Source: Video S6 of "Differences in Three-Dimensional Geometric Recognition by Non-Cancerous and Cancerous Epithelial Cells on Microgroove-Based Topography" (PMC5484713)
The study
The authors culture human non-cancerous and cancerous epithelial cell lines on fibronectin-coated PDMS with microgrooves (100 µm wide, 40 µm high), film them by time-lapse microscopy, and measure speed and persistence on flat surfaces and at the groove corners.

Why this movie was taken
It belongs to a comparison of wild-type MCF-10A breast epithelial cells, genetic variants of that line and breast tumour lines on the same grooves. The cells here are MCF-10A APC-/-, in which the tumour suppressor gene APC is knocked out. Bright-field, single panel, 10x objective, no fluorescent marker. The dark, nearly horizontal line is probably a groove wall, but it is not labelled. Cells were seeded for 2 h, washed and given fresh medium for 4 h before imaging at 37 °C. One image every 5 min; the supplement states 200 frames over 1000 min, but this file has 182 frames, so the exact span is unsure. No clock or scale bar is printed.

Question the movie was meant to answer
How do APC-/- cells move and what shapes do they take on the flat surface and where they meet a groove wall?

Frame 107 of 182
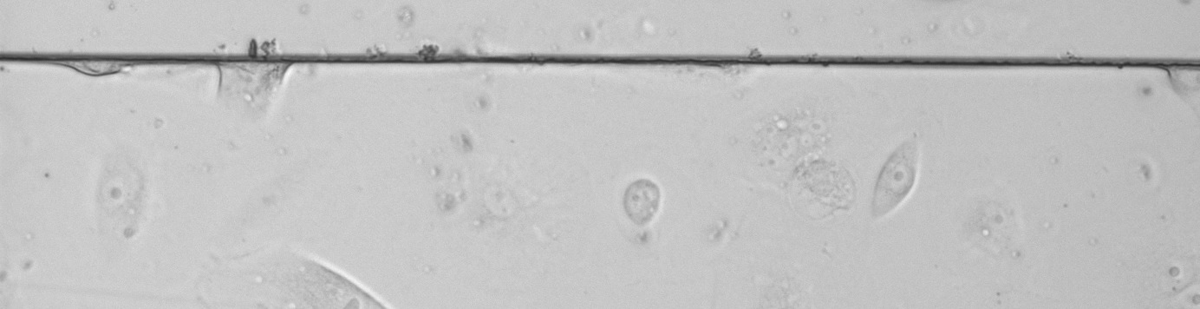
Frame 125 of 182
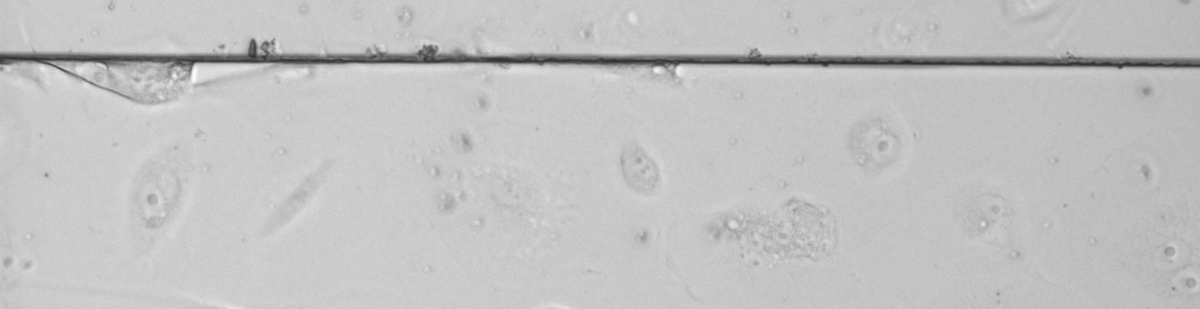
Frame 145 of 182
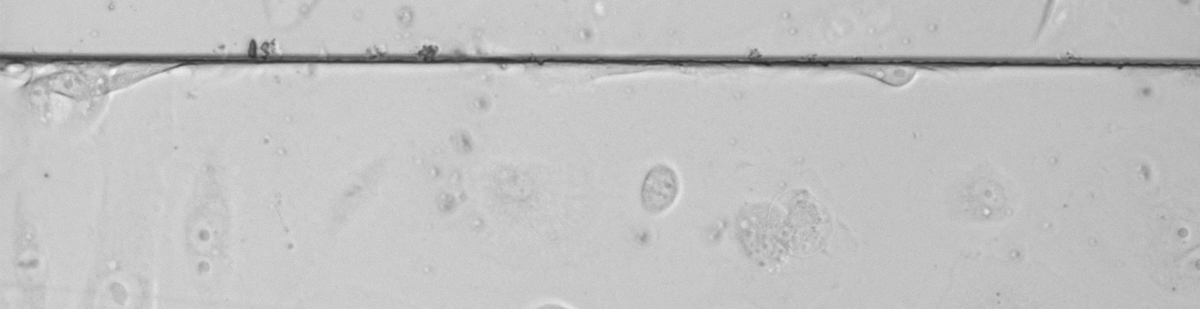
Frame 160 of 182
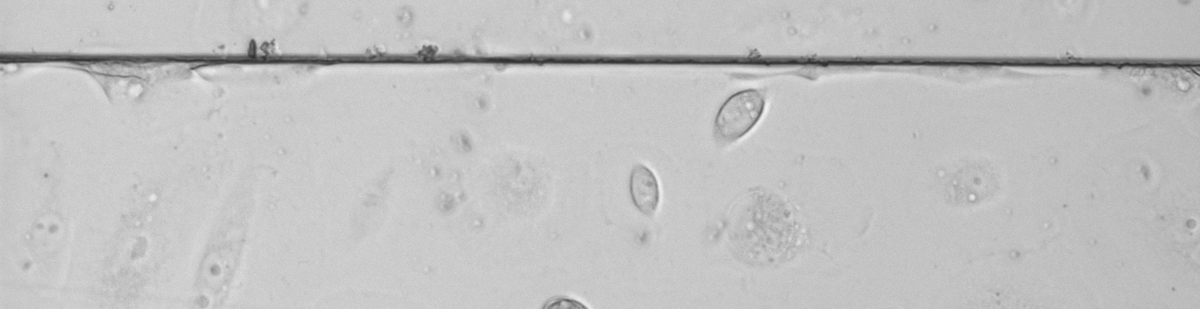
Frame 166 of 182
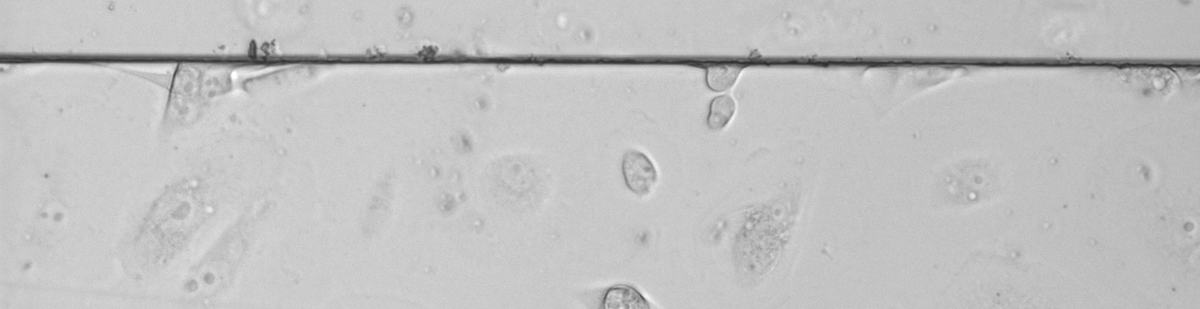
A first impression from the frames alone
Head-on wall cells neither repel nor pass, but stay overlapped for about 6 h and reverse as one unit. Seen: the glider and the oncoming cell stall front to front, overlap, are pressed toward the field edge, and then move back together with several nucleus-like discs in one body. Known: reversal, sticking and walking past all occur on narrow tracks. Inference: contact inhibition is incomplete here, and the pair seems to re-form one shared front. Cell-cell adhesion (APC also controls β-catenin) or the lack of turning room at the corner could explain it.

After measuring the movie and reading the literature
Colliding wall cells join, then reverse together
In one event, two APC-knockout breast cells that met head-on along a groove wall overlapped, one turned round, and they travelled to the edge of view and came back in one cluster, probably with a third cell; in one wild-type event cells also joined and ran together, but returned apart.

When cells on one wall meet front to front, they can back off, slip past, stick, or join and move together. The first reader proposed that two APC-/- cells neither repelled nor passed, stayed overlapped for about six hours and reversed as one unit. This rests on one clean event. Its cause, and any link to APC or to the corner, cannot be tested here: no labels, no scored flat-floor meetings, and one event per genotype.

Most of the visible course is real. A glider slows from 8.2 to 2.5 px per frame as it nears an oncoming cell, which stalls. The bodies are apart at frame 118 and merged by 121-122, later than claimed. They move left together, the oncoming cell's nucleus at 5.6 px per frame; that nucleus turns at 135-136 and the group runs right at 9.1 px per frame in 154-178. The cluster shows no gap to the last frame, at least 300 min. Drift and splicing do not explain it.

Two parts do not hold. The oncoming cell does respond, reversing to follow the glider. And this is probably not just a pair: another cell edge is met before the turn, and at least three nucleus-like bodies sit in the returning group. Identity stays open, since two automatic links of the oncoming nucleus failed, two were weak, and the glider's nucleus was not tracked through 136-160.

In wild-type Video S1, a right-moving cell meets left-moving cells at frame 77; they overlap and run left as three, but two come back right well apart and a third leaves by frame 96. So overlap and joint travel need no APC loss, while the cohesive return was not seen in that one wild-type event. The run measure even shows gaps at frames 85-87, and its thresholds differ between movies. One RWPE1 meeting overlapped and parted in about 65-75 min. Against an APC-/- trait, another APC-/- cluster in the same movie broke up. Three further movies were opened but not scored.

The source paper does not describe this: it mentions collisions once, for Video S8, and Fig. 4 plots single-cell speed and persistence. Joint travel after a head-on meeting is a named outcome, chaining, with trains that grow by collision. What is left is one example at a groove wall with a joint return.

Verdict: observation partly confirmed; a new case of a known kind, with longer contact in APC-/- as a weak lead.

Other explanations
1. Two cells only, with several nucleoli or one binucleate, turning spontaneously (about 15%). For: G shows two dots at 111-115. Against: another cell edge before the turn; three bodies and borders later.
2. Cell exchange at the edge, G leaving and another cell becoming the front (about 20%). For: G is not continuously identifiable at 136-160. Against: N followed through most of the turn; cluster never empty.
3. APC loss prolongs contact or makes the return cohesive (genotype claim, about 12%; can coexist with the main explanation). For: at least 300 min in one APC-/- event; wild-type cells in one event parted within 95 min and returned apart. Against: n=1 v 1, different fields, crowding; another APC-/- cluster broke up.
4. Lack of turning room at the corner: weakened, since cells turn at the same kind of wall in S1 and S6; not tested against flat floor.
5. Splice, drift or focus artefact: splice and drift rejected.

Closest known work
Nearest opened: PMC5161303 (passages): head-on outcomes on stripes are reversal, sticking, walk-past and chaining ('cells form a pair, collectively migrating along the pattern'); NRK-52E trains by Desai et al. are described there and trains grow by later collisions. Same: pair formation, joint travel, growth. Differs: flat stripes and a model; no groove corner, no APC, and no joint return of a train in the passages read. What is left as new: one APC-/- example at a groove wall with a joint return.
PMC3773336 (opened, passages): neural crest on lines; reversal, failure to dissociate or walk-past; most cells have parted by 30 min. Same: failure to part. Differs: cell type, no joint run.
PMC7145876 (opened by word search): same microgroove system; normal cells persist along walls 'until they collided with other cells'. Differs: no train, no APC.
PMC4552721 (abstract only): E- to N-cadherin switch governs whether cells separate after contact.
Further searches gave no more direct match.

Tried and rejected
Saturated gain sheets, replaced. Splice and drift rejected. 'Neither repels' rejected as stated: N reverses. 'Two-cell unit' not upheld. My own earlier wording that wild type does 'much the same' is withdrawn: the wild-type return was not cohesive. Division inside the cluster: no rounding seen, although another cell rounds and divides plainly at 161-166. S7 and S8 kymographs could not separate cells. Measurements against my reading: two failed and two weak nucleus links; the S1 run measure shows gaps at frames 85-87 although a check shows the cells close or touching, so the wild-type train may have been joined continuously for only about 40 min; S1 and S6 used different thresholds (0.03 and 0.02) and gap widths (6 and 10 px), so durations are not strictly comparable.

